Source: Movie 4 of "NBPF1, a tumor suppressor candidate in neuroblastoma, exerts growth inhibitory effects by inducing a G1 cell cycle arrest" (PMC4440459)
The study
The authors express NBPF1, a protein encoded by a gene disrupted in a neuroblastoma patient, in human cell lines and test what it does to the cell cycle and to cell fate. In the live imaging, cells making EGFP-NBPF1 are compared with cells making a control fusion, EGFP-luciferase.

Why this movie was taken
It is the control for the drug-treated imaging. HEK293T human embryonic kidney cells were transiently transfected with EGFP-luciferase, so not every cell need fluoresce. Aphidicolin, which inhibits nuclear DNA replication and blocks cells in early S phase, was added 24 h after transfection; filming began about 24 h later. Single panel: grey is the transmitted-light (DIC) image; EGFP fluorescence is overlaid in pseudocolour, from blue (low) to yellow (high). Spinning-disk microscope, 40x oil objective, one image every 10 min for 15 h (printed clock 0 to 900 min). No scale bar is given.

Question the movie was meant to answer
In aphidicolin-treated cells, what happens over time to the level and distribution of the control EGFP fusion, and to the cells carrying it?

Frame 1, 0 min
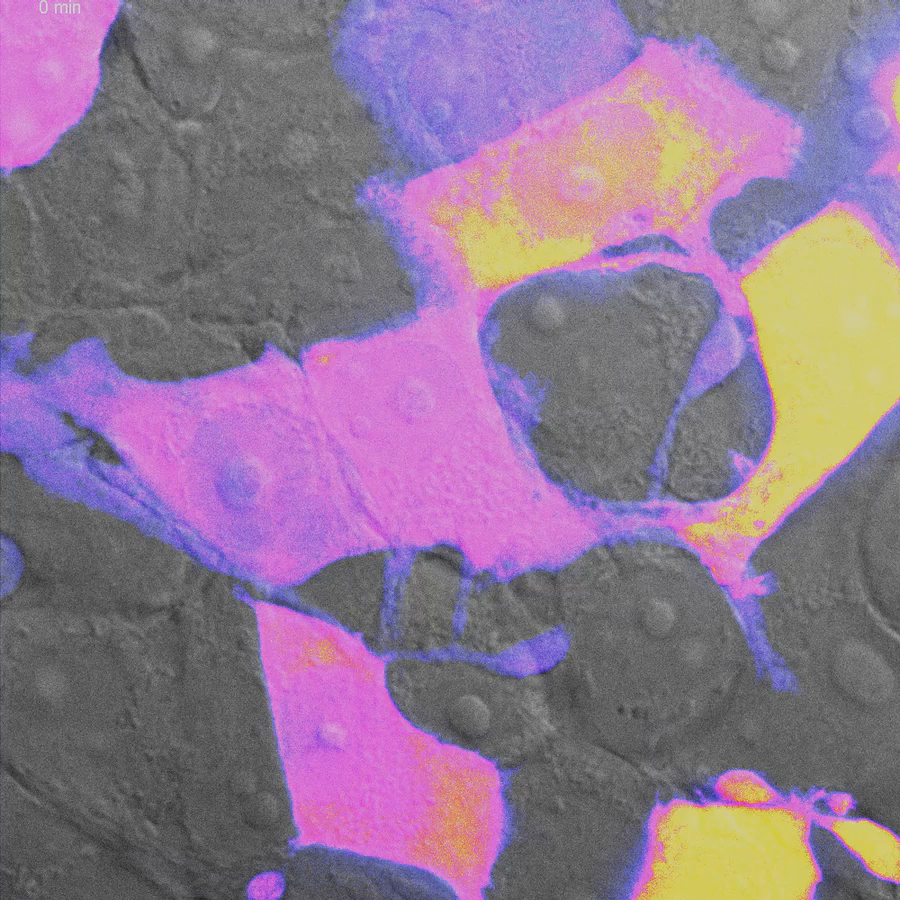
These HEK293T cells form a crowded, flat sheet in which only those that took up plasmid make EGFP-luciferase. Reporter level differs widely between neighbours, from none to the top of the scale, probably reflecting plasmid dose and expression; saturation could hide further rises in the brightest cells. Normally the cells would copy their DNA, round up and divide, diluting the fusion. Aphidicolin, present for about a day, inhibits the replicative DNA polymerases but does not directly stop transcription or translation, so arrested cells can keep growing and accumulating protein. The movie asks whether they do so, and whether they survive, when carrying an inert fusion rather than NBPF1.

Right now most cells look arrested but alive: they are spread, with large interphase nuclei and prominent, often single nucleoli, and I see no clear mitotic figures. That fits continued growth without division, though one frame cannot prove it. The fusion fills the cytoplasm diffusely and is also seen over nuclei, somewhat weaker there in several cells, as expected for a largely soluble protein too big to cross nuclear pores freely. Expressing cells send thin processes over or between unlabelled neighbours. Small, bright rounded bodies beside one strong expresser may be blebs or fragments, possibly early stress.

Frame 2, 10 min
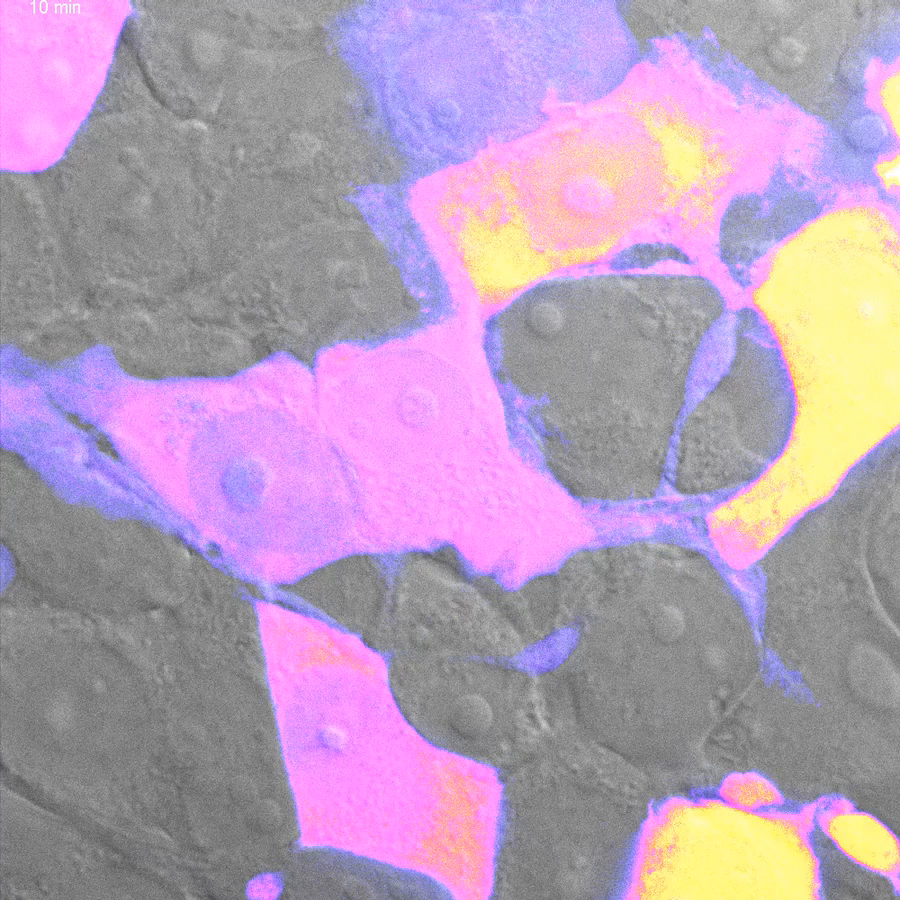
Aphidicolin-blocked cells are still remodelling their edges: the drug stops DNA copying, not the actin cytoskeleton or adhesion turnover. The strongest expresser beside the enclosed unlabelled cells has drawn in its ragged lower end to a blunt tip, leaving thinner, dimmer processes along its neighbours. That probably reflects actomyosin contraction after adhesions release. Its inner margin has also receded, while the unlabelled cells bulge into that space. Below the central expresser, the two fine strands crossing unlabelled cells have largely gone and the process they joined has thinned, while that cell's lower margin pushes out new lobes. The strands may have retracted, although a small focus shift could also hide such thin processes.

Nuclei and nucleoli keep their form, and no cell rounds up for mitosis or collapses. EGFP-luciferase keeps its diffuse, cytoplasm-rich pattern. The paler overlay is not evidence of new protein, since the transmitted-light background brightened too.

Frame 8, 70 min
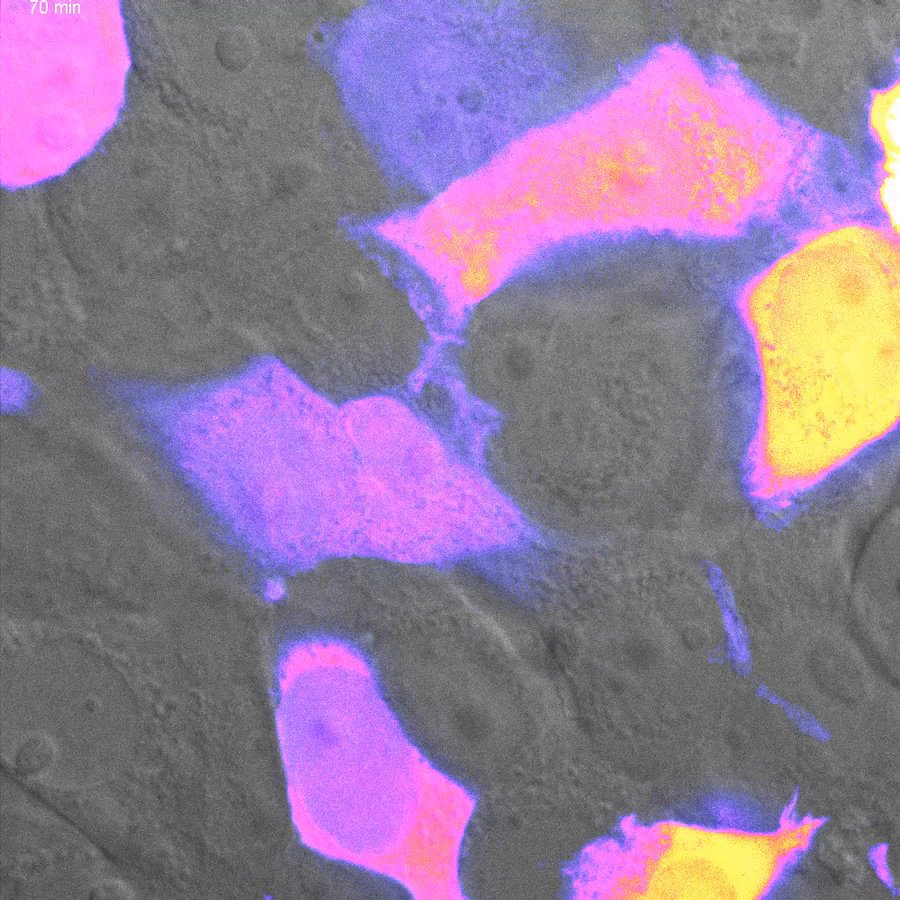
The aphidicolin-blocked cells mostly keep their arrangement over this hour. The fine processes between expressers seem to vanish by 70 min, but they were present at 60 min and had dropped out and returned before that, so this is a change of focal plane, probably upward through the cells. The 10 min strand "retraction" was therefore probably focus too. The processes likely run low, near the substrate beneath or between unlabelled neighbours, while the cell bodies rise as narrower domes above them.

This plane sections the lower expresser's large oval interphase nucleus, where EGFP-luciferase is clearly weaker than in surrounding cytoplasm, supporting limited nuclear entry. The rounded bodies beside the bottom expresser lengthened into lobes before leaving focus, which suggests motile protrusions more than dying fragments.

No cell divides or visibly dies, consistent with the block. Several expressers look paler than at 10-20 min mainly because the transmitted-light background fell back; allowing for it, EGFP-luciferase is nearly unchanged between 30 and 60 min, with at most slight dimming.

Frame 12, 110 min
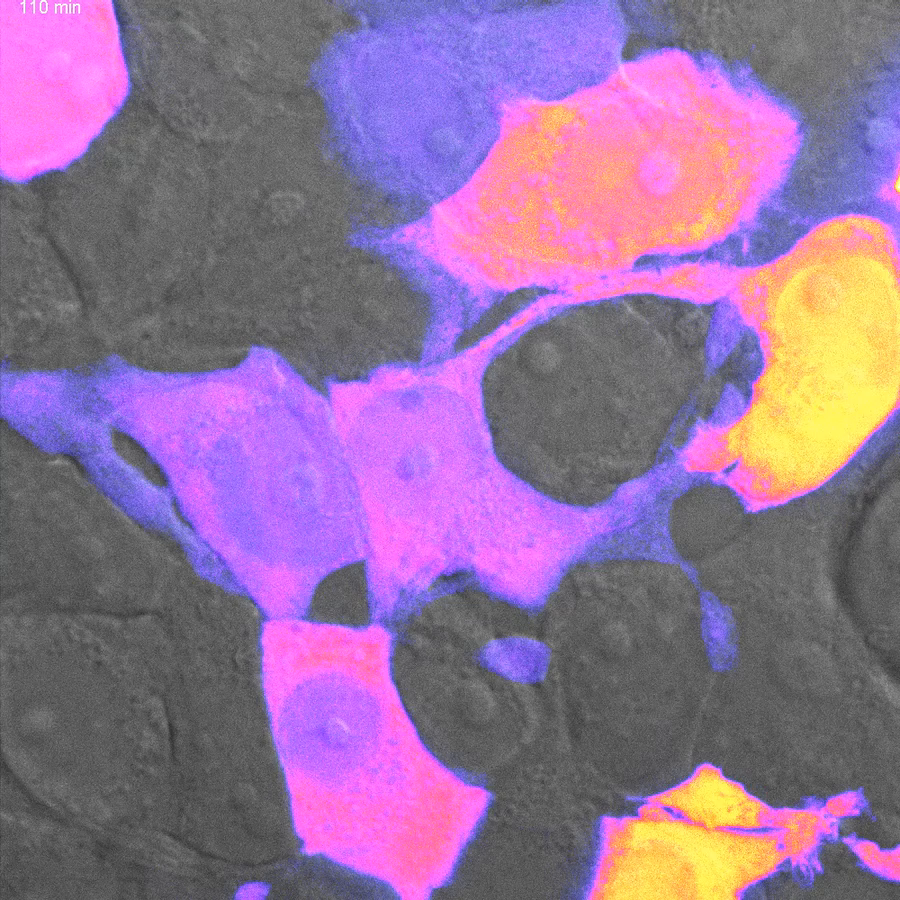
The aphidicolin-blocked cells keep a connected layer of low processes beneath and between their neighbours. These processes return at 110 min, wrapping the enclosed unlabelled cell, which supports the earlier reading that their disappearance was a focus change. Repeated focal shifts account for most of the apparent reshaping, including the lower expresser's nucleus seeming to shrink and round up.

Comparing similar planes at 90 and 110 min, the upper expresser has probably narrowed the gaps between its lower margin and the strong expresser's process, while a slit has opened farther along that process. This modest edge remodelling fits continuing actin and adhesion turnover.

The "central expresser" in earlier notes now looks like two cells, each with its own nucleus and separated by a sharp border. They were already paired, so this is not a division. EGFP-luciferase is depleted from the lower expresser's nucleus but nearly even across the upper one's, with a weaker nucleolus. No mitosis or death is visible, and the focal shifts prevent a reliable reading of reporter accumulation.

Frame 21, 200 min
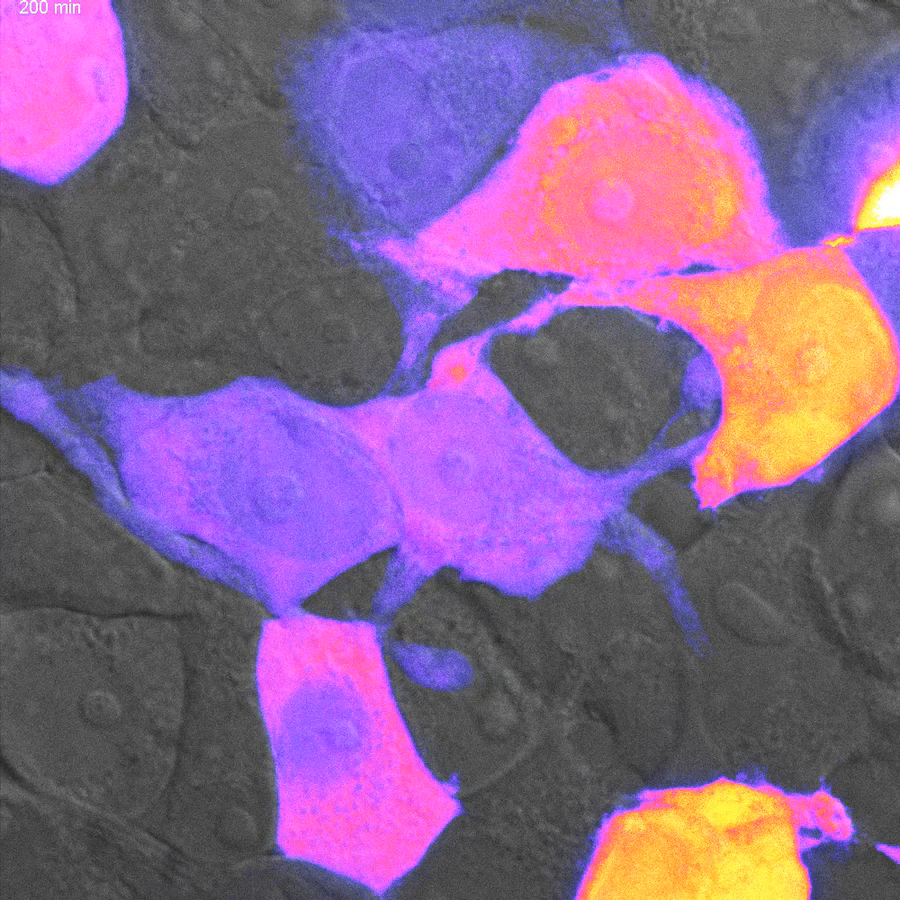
The aphidicolin-blocked cells are actively remodelling their protrusions, and this time the movement is steady enough to trust over focus shifts. The strong expresser's long process has thinned and drawn away from the upper expresser's arm, widening the slit between them. A bright swelling has formed where it meets the central pair, from about 160 min, probably cytoplasm collecting at the tip of a retracting process. Below the pair, a bulb-ended process has moved back toward the cell bodies, while another now runs as a continuous arm between unlabelled neighbours. The bottom expresser briefly extends, then withdraws, a side process. Actin and adhesion turnover evidently continue without division.

EGFP-luciferase keeps its distribution but looks weaker in the strong expresser and central pair, and little changed in the lower one. Spreading, focus or bleaching could contribute; net accumulation is not evident. The very bright edge cell, already seen at 40-100 min as a lobed body in higher planes, now keeps a bright node against the strong expresser's corner while the rest glows out of focus. It is probably a raised, rounded cell on a small foot, but too little shows to call mitosis or death. I see neither elsewhere.

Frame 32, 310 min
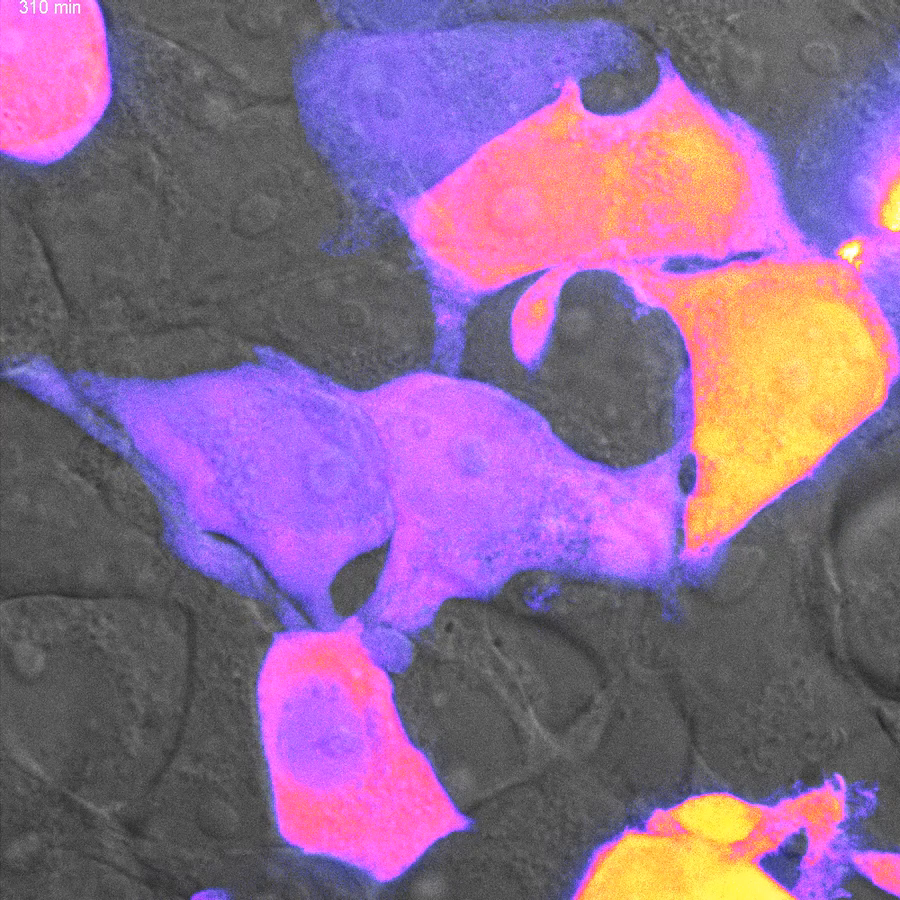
The aphidicolin-blocked cells keep trading contacts. The strong expresser's swollen process stays attached to the central pair, stretches into a spindle, then lets go by 310 min and hangs as a free club beside the enclosed unlabelled cell. This supports the reading of a retracting tip: tension probably built until the adhesion failed. Meanwhile the right-hand cell of the pair broadens its thin arm into a thick lobe that nearly closes the gap to the strong expresser, while its downward process tapers away, so protrusion is being redirected, probably by local actin assembly. Small EGFP-excluding spots near this lobe are probably vesicles or other organelles.

The upper expresser's nucleus drifts toward its narrower end. From about 280 min its outer margin is notched around a small rounded space with no visible nucleus, probably a gap opening between cells, leaving two pointed horns that are probably still anchored.

EGFP-luciferase rises and falls by about a tenth from frame to frame, in step across most expressers, as focus shifts would cause. The strong expresser ends level with 200 min and the lower one slightly brighter; the lower nucleus stays depleted. That does not show accumulation. I see no clear division or death among the expressers in view.

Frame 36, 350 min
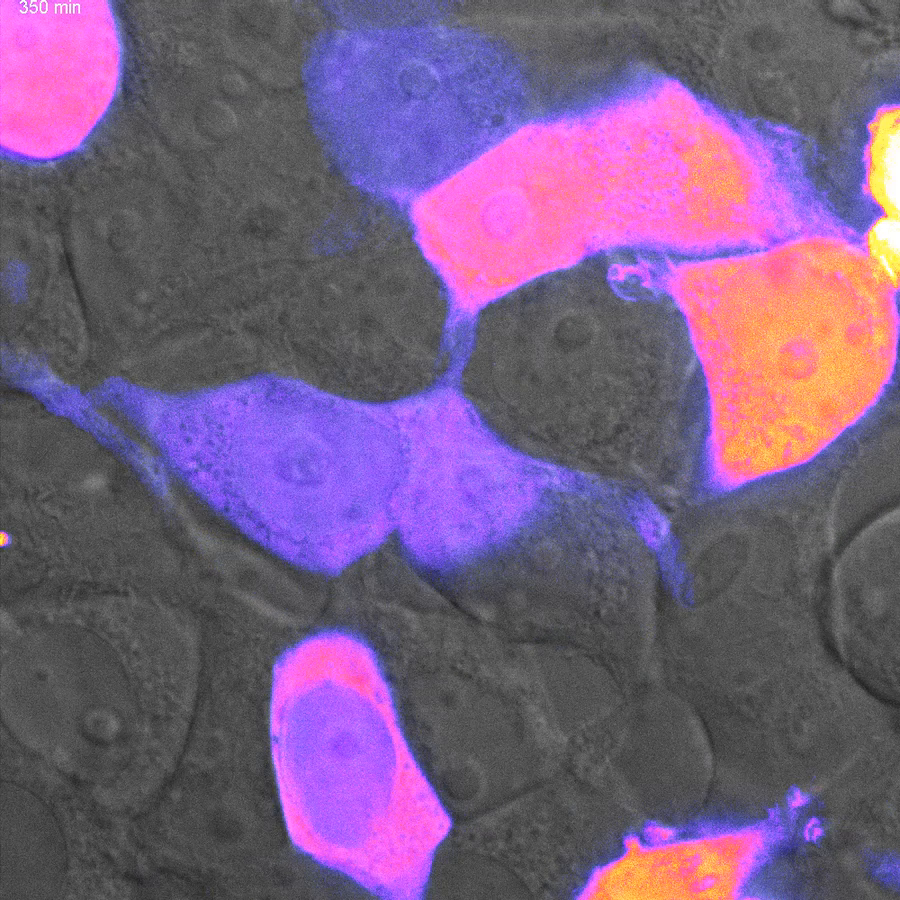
The aphidicolin-blocked expressers are still rearranging contacts. Up to 340 min, in similar planes, the upper expresser's two horns close together until the rounded space between them is almost gone, as if sealing a small gap in the sheet. The free club shortens toward its base. A faint thread from its tip to the pair at 330 min is probably a retraction fibre, so the earlier release may not have been complete. The strong expresser pushes a narrow foot along the pair's broad lobe, probably by actin-driven protrusion.

At 350 min the focus jumps, probably upward, so the loss of club, foot and lobe is not collapse. A granular, EGFP-poor area appears exactly where the lobe lay and keeps the lobe's outline. It is probably the lobe itself, still visible in the thicker transmitted-light section but sloping below the thin fluorescence plane. The lower expresser's large oval nucleus again excludes much EGFP-luciferase.

The upper and strong expressers dim by about a tenth from 310 to 340 min, before the jump; focus or bleaching could contribute. The very bright edge cell is now sharper, lobed and probably raised, but mitosis, death and loose attachment remain indistinguishable.

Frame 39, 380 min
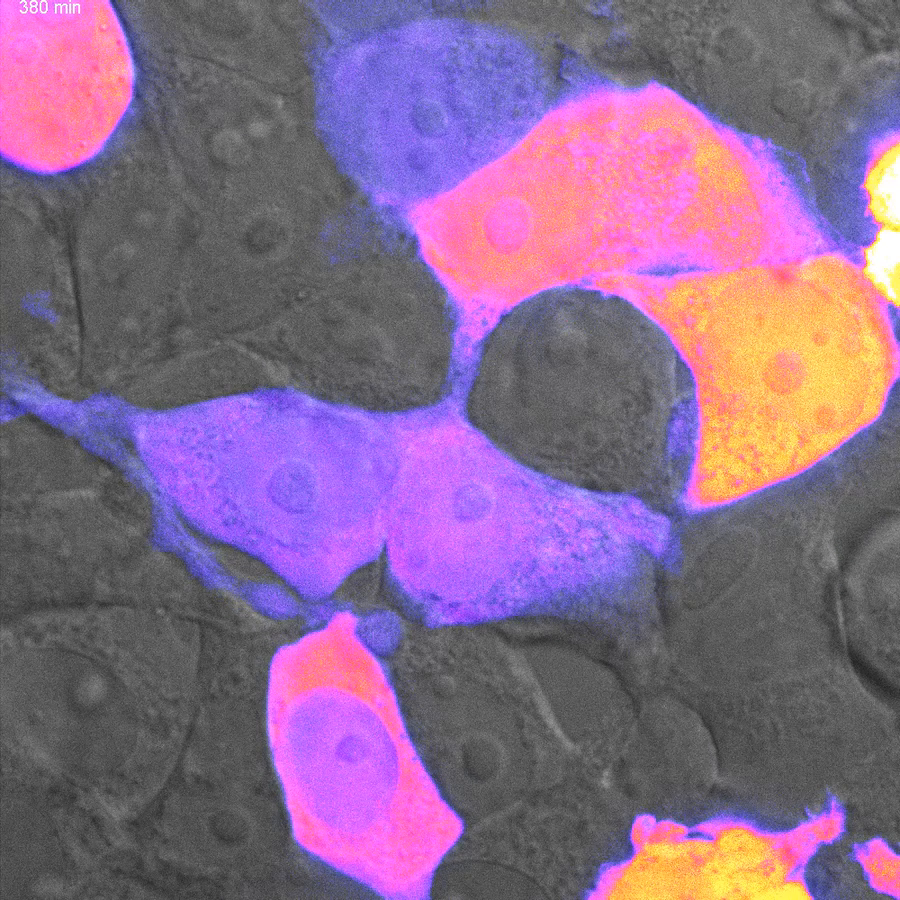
The aphidicolin-blocked expressers remain spread in interphase, their low processes still linking neighbours. The broad lobe of the pair's right-hand cell progressively reappears as focus returns downward, and EGFP-luciferase fills more of the granular area at each step, with the same vesicle-sized dark spots. This supports the view that the granular area is the cell's own lobe, thinning toward its edge, with its upper surface above it out of the fluorescence plane.

Beneath the pair, a beaded process from the left-hand cell's outer end becomes continuous by 380 min and reaches the lower expresser's pointed tip. Some of this may be true extension, because its reach grows after the main focus change. The right-hand cell's tail shortens over the same period, fitting retraction.

EGFP-luciferase brightens from 360 to 380 min in the strong and upper expressers and the pair's right-hand cell. This fits continued synthesis without division, but comparable focus shifts have reversed such gains before. The lower nucleus stays depleted. I see no clear division or death; the very bright edge cell remains lobed and ambiguous.

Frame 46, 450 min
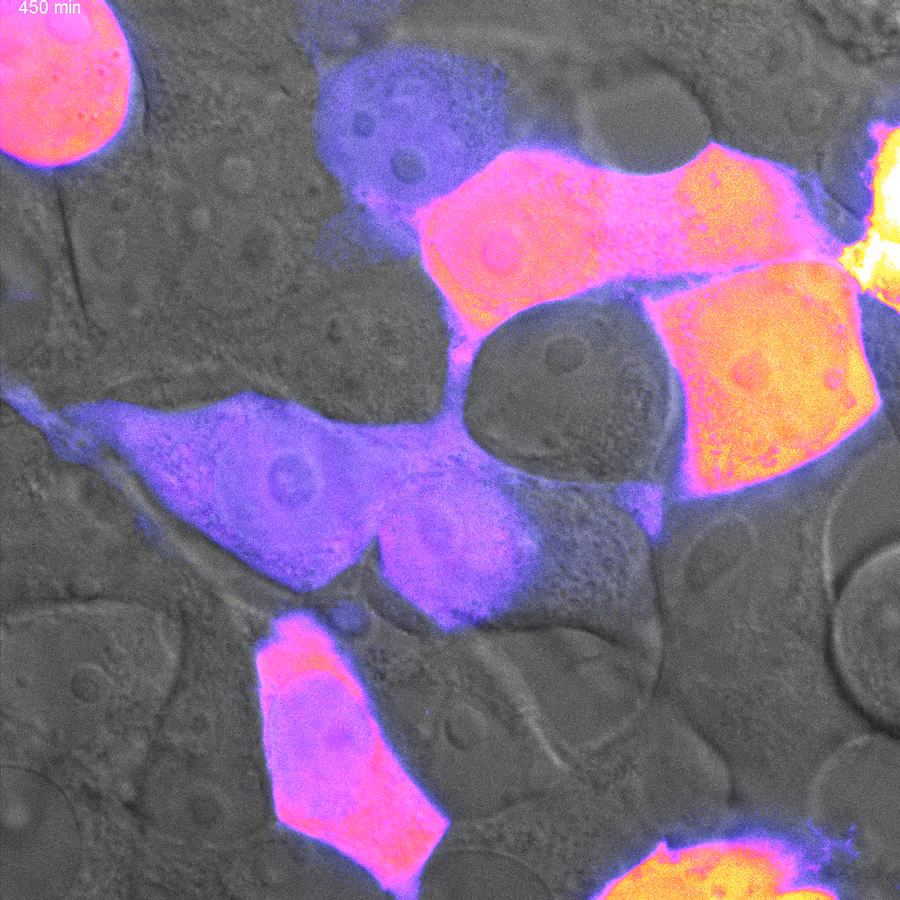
The aphidicolin-blocked cells stay in interphase, and a brief low focal plane at 400 min shows how far they overlap. There the strong expresser's long foot lies against the pair's right-hand cell, whose lobe spreads broadly, and the upper expresser sends a spike and fine thread across the area of the enclosed unlabelled cell. All are lost in the higher planes before and after, so this is not extension and collapse. The EGFP-poor granular area returns with those planes inside the outline the lobe had at 400-410 min, as expected for a low, organelle-rich lobe sloping away from a taller cell body.

In similar planes from 430 to 450 min, the upper expresser's outer margin becomes concave beside a smooth, rounded space. The space shows no texture or nucleus, so it is probably a gap opening between cells, with the upper expresser's waist narrowing and thinning as that margin draws in.

EGFP-luciferase shows no sustained rise. The lower nucleus contrasts less with its cytoplasm in some planes, probably because of focus rather than nuclear import. I see no clear division or death.

